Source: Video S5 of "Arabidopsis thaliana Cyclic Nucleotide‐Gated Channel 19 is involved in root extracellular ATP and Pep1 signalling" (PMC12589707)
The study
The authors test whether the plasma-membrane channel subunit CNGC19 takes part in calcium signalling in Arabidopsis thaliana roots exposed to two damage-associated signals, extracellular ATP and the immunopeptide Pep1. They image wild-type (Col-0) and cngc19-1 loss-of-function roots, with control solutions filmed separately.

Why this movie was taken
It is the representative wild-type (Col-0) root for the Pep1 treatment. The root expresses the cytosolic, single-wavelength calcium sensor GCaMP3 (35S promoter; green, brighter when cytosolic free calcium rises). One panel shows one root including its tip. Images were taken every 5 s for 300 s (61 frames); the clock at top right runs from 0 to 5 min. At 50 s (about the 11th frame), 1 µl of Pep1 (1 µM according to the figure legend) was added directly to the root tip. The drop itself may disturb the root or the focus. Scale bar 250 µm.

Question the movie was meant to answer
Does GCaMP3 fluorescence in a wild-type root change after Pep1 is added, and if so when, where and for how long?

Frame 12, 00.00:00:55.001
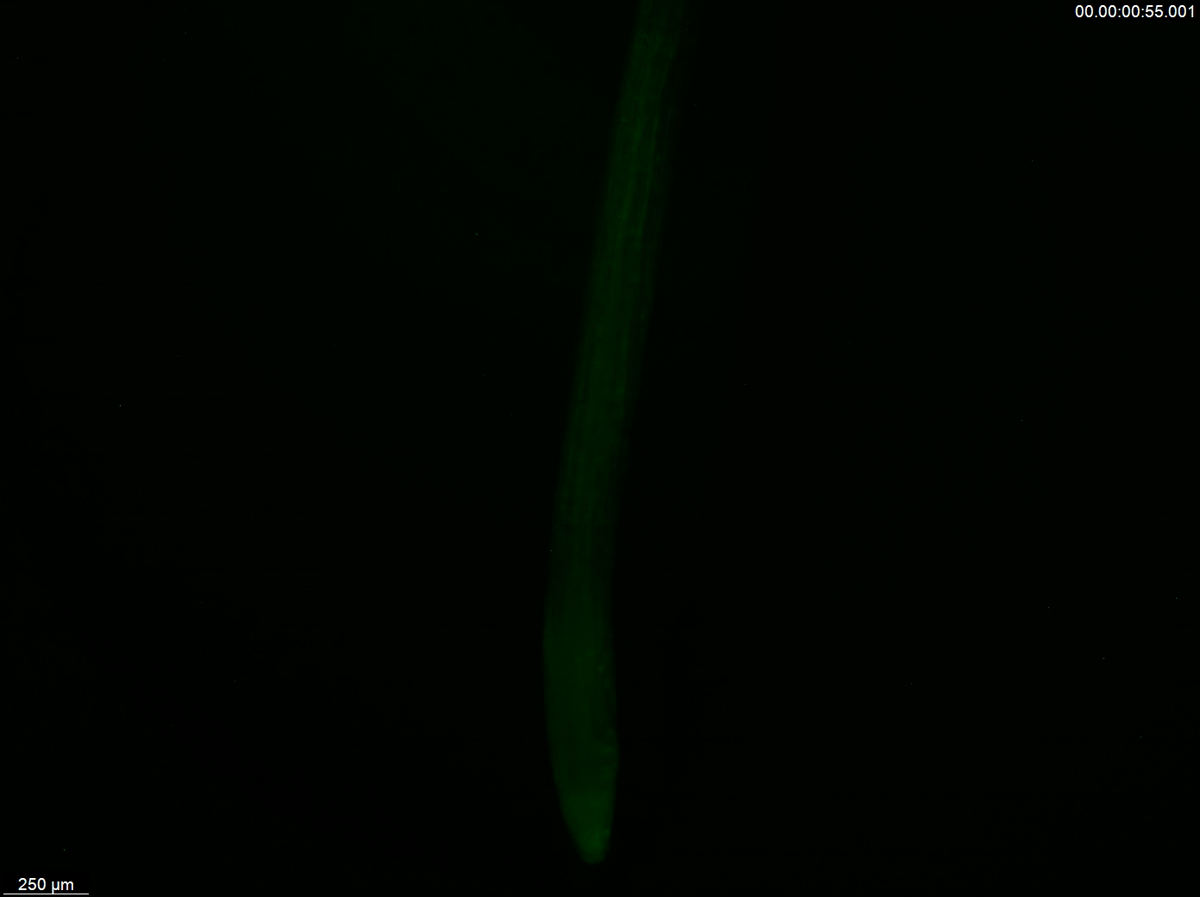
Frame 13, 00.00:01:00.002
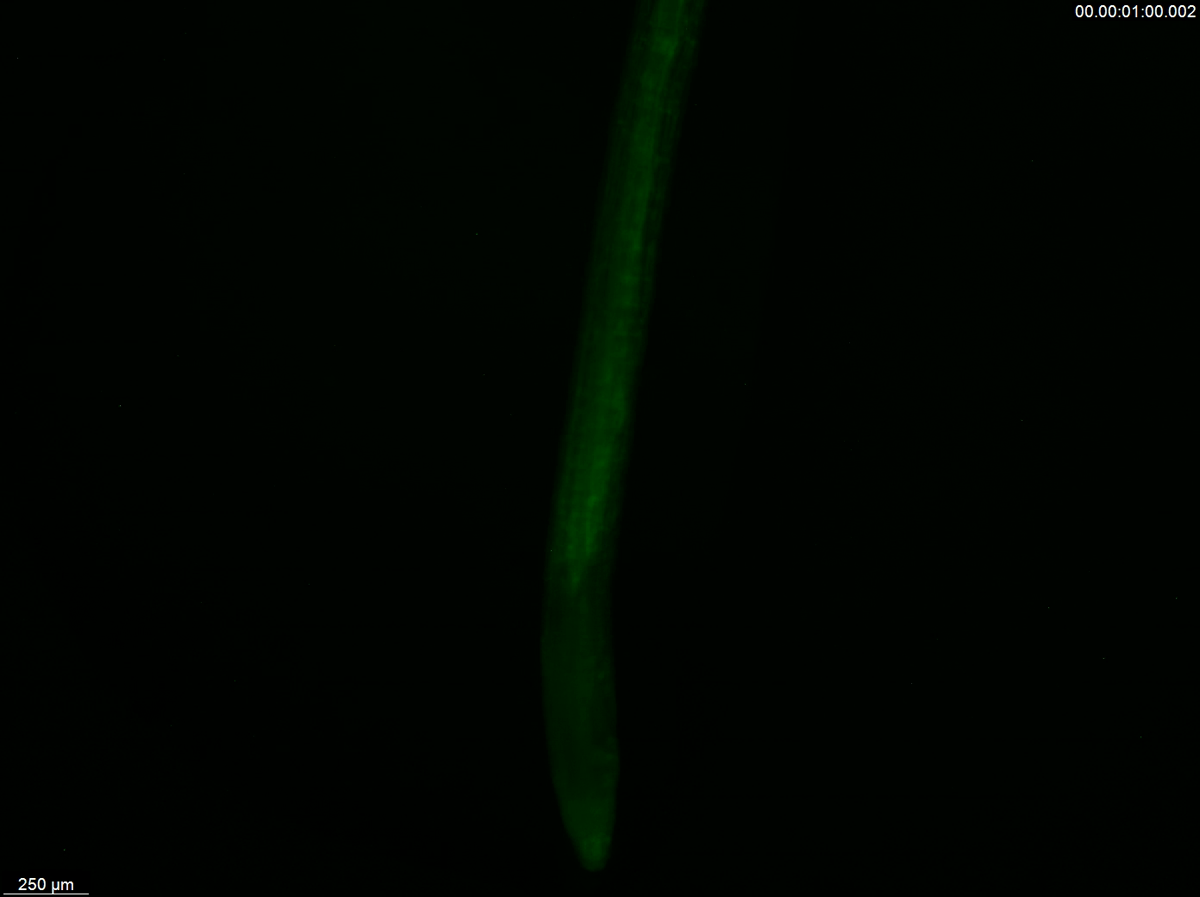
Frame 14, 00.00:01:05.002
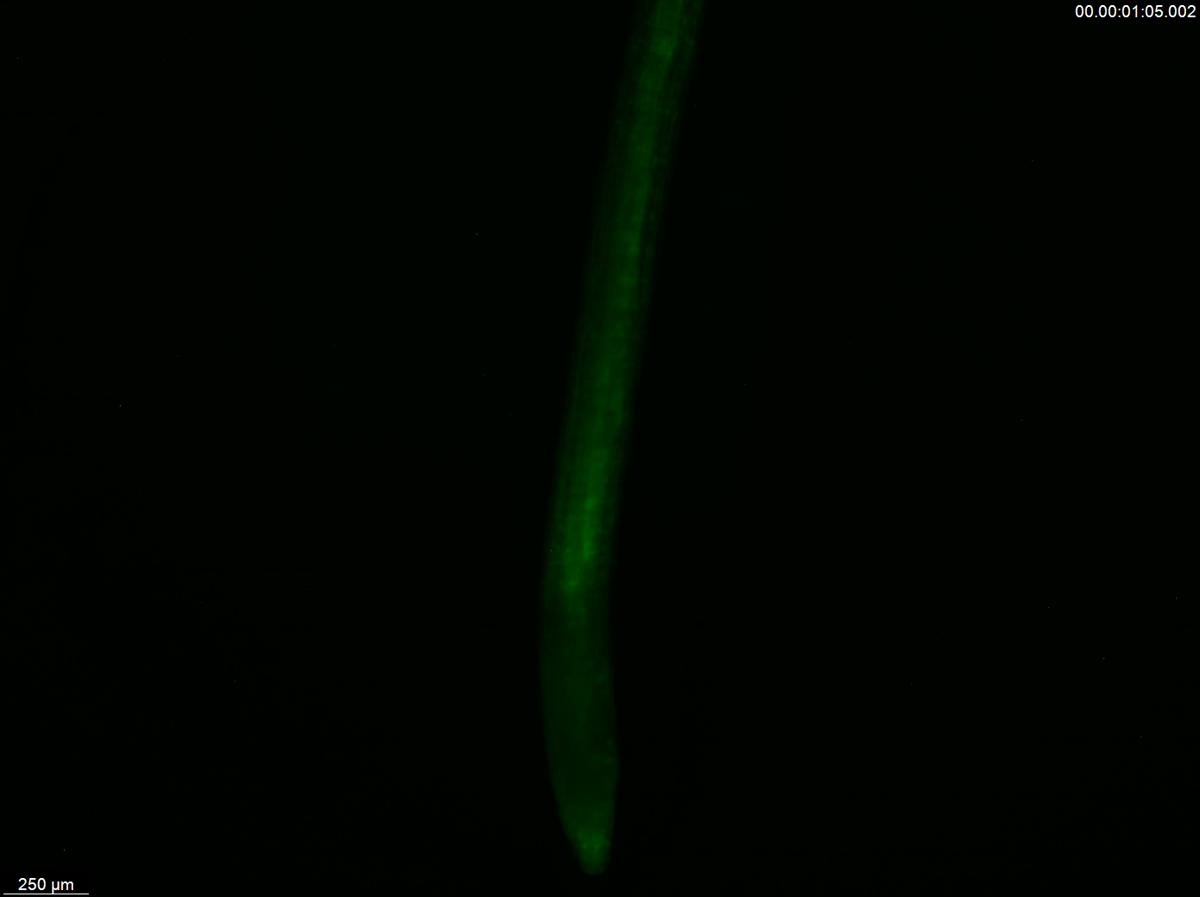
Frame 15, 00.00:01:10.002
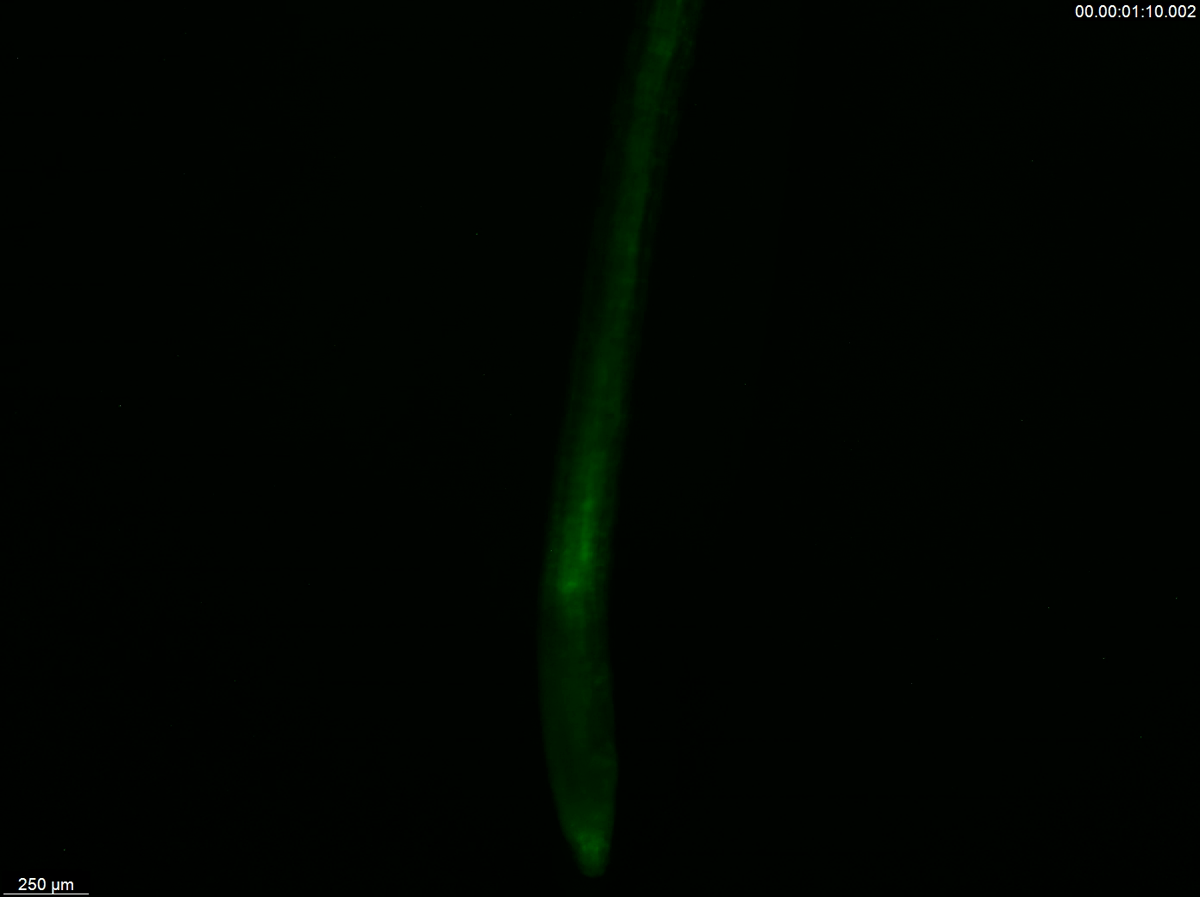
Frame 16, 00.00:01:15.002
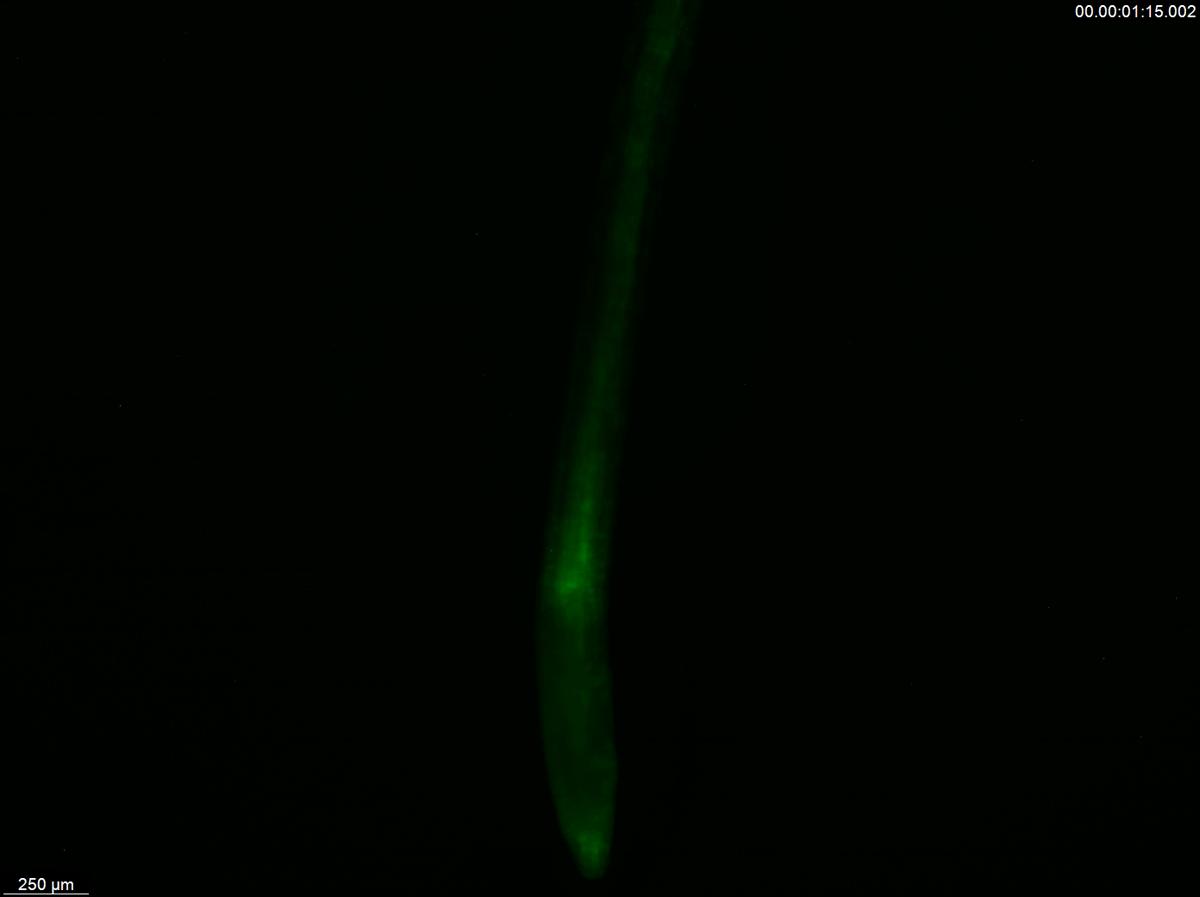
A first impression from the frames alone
Calcium rises far from the applied drop first and reaches the meristem last, with a tipward front that slows sharply. Seen: elongated tissue is up by 55-60 s, young elongating cells peak at about 85-105 s, most of the meristem at 115-130 s and the distal meristem at about 135 s, although the drop was aimed at the tip. The notes give a tipward limit moving about 0.1-0.2 mm in one 5 s interval, then about 60 µm, then about 20 µm, before scattered meristem cells switch on. Inference: neither one constant-speed wave nor diffusion from the apex predicts this. It could combine a fast wetting or touch phase in the older root with slow Pep1 signalling, a developmental gradient of sensitivity, or a relay that slows as it enters small dividing cells. The control root described in the notes lacks the later movement, which favours Pep1 for the slow part.

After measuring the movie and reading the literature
Root calcium spreads tipward, braking near the meristem
After a drop containing Pep1 was put on an Arabidopsis root tip, calcium rose first in the older tissue and then crept slowly toward the tip, but one of three roots given a control drop did much the same, so the pattern does not by itself show an effect of Pep1.

What cannot be settled comes first: no file here tests the cause. There is no tracer in the drop, no uniform perfusion, one root per treatment and genotype, and I could not display the Fig. S5 and S1 panels.

In this wild-type root calcium does not start at the tip and climb. Tissue beyond 1.1 mm is half-risen by 55-57 s, together within the 5 s frame interval. The lit region's lower edge then moves into young elongating cells and brakes: about 47 µm/s from 1.1 to 0.9 mm, about 6 µm/s from 0.9 to 0.7 mm. Most of the meristem rises nearly together (half-rise 94-107 s) and peaks at 115-145 s. Three onset definitions and a pixel map agree. The reader's description is right, with one correction: the extreme tip has a small early rise and a stronger late one at about 200-250 s.

The interpretation is weaker. Counting movies, the slow front appears in 3 of 6: 2 of 2 with Pep1, 1 of 3 controls, 0 of 1 with eATP. The control that has it is wild type with 0.6 mM NaCl: mature tissue at 57-58 s, front at 15-19 µm/s from 1.1 to 0.7 mm, meristem peak at 140-145 s. So Pep1 is not strictly required. But the two matched half-MS controls lack both the early rise and the front, so a drop is not sufficient, and Pep1 may make the response likelier. The Pep1 root also stays raised at 215-280 s when the NaCl root does not; that is one root each.

The drop's rim reaches the tip by 55 s and the edge of its bright bulk lies near where the fast phase stops, so uneven delivery is possible. Against it, both matched controls show similar footprints without a front. A developmental delay is possible, but the step in resting fluorescence coincides with the braking point in only 1 of 3 movies. A relay is untested.

The paper's legends give means that fit partly: Pep1, sub-apex 60 and 115 s, apex 70, 135 and 255 s (n=15); NaCl, sub-apex 70 and 125 s, apex 75 and 130 s (n=16), a lag of one frame. It describes no front.

Drop-only calcium rises are known, as are slow tipward waves from salt or PEG (the nearest paper). The same lab found no drop rise with GCaMP3 and no mature-to-apex eATP wave, which counts against my reading. What remains new is the slowing itself. I file it as a new case of a known kind, with modest interest.

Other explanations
Rivals 1-3 concern how the slow part arises and can act together; rival 4 concerns Pep1.

1) Uneven delivery under the drop (about 30%). For: in S5 the edge of the bright bulk of the drop lies about 930 µm from the tip at 55-60 s, close to where the fast phase stops, and the footprint fades from 55 to about 95-100 s, the period of the slow front. Against: the outer rim already reached the tip at 55 s; no tracer; S7 and S8 have similar, longer-lasting footprints and no front; the match is 1 movie only, because no usable footprint was seen in S6, S3 or S1.

2) Developmental gradient of latency (about 30%). For: braking begins about 0.9-1.2 mm from the tip in all three movies that show it, and much of the meristem rises nearly together. Against: the steepest step in resting fluorescence (720, 990, 710 µm in S5, S6, S3) matches the braking position (about 930, 1030, 1200 µm) only in S6; in S3 it is about 490 µm off.

3) Tipward relay slowed in small cells (about 25%). For: 6-19 µm/s is in the range of published tipward osmotic waves (6.8, 11.6 µm/s). Against: same lab found mature-zone eATP evokes no apical response; no local stimulation here.

4) Pep1-driven slow phase (about 25%). For: 2 of 2 Pep1 roots have it and both matched controls lack it. Against: the S3 control root has it without Pep1.

5) Motion, focus or display artefact (under 3%): tip-aligned, multi-fold, three onset definitions agree.

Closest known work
Nearest: PMC9871814 (opened, passages): dual-flow RootChip with GCaMP3. NaCl or PEG at the differentiation zone starts a tipward wave at 6.8 or 11.6 µm/s, then a rise at the tip. Same: tipward direction, slow speed. Differs: 100 mM NaCl or 20% PEG applied locally; no Pep1; no braking in the passages I read. Left as new: only the strong slowing about 0.9-1.2 mm from the tip after a drop on an agar-grown root, seen in 3 of 6 movies.

PMC7503278 (opened, passages): a drop of half MS alone raises root calcium, ascribed to touch or hypoosmotic shock, and reduced by fresh plates and pretreatment. Same: variable drop response. Differs: no axial front in the passages read.

PMC6943698 (opened, passages and one section): local eATP across an agar gap; apex can drive sub-apex; a reverse wave 'cannot be generated'. Control solution gave no GCaMP3 rise there, which counts against a general drop effect. Other stimulus.

PMC10286661 (opened, passages): eATP wave from the apex; control solution gives a touch response that is larger when the apical mm is present, which also does not fit a mature-first drop response.

PMC5626561 (not opened; abstract opening only): AtPep1 is a stronger elicitor than flg22 or chitin in roots.

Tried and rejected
Display or focus artefact (rejected: tip-aligned profiles, background traces, three onset definitions). Strict need for Pep1 (rejected by 1 control root, S3); that Pep1 makes it likelier or stronger is not rejected. 'The same whatever the solution' (withdrawn: S7, S8 lack it and S1 barely brakes). 'More than tenfold braking' (withdrawn: the fast phase is unresolved and may be simultaneous, and eATP shows little slowing). cngc19-1 Pep1 near 800-1200 µm is unreliable because baseline SD/F0 reaches 18% before the drop, so its front speed (3-13 µm/s) is indicative only. Drop footprint could not be compared across movies: S3 and S1 are banded by compression, S6 shows none after frame 11. In S3 half-rise at 500-750 µm is non-monotonic (83-105 s); the fixed threshold is smoother there. Supplementary image panels could not be displayed.

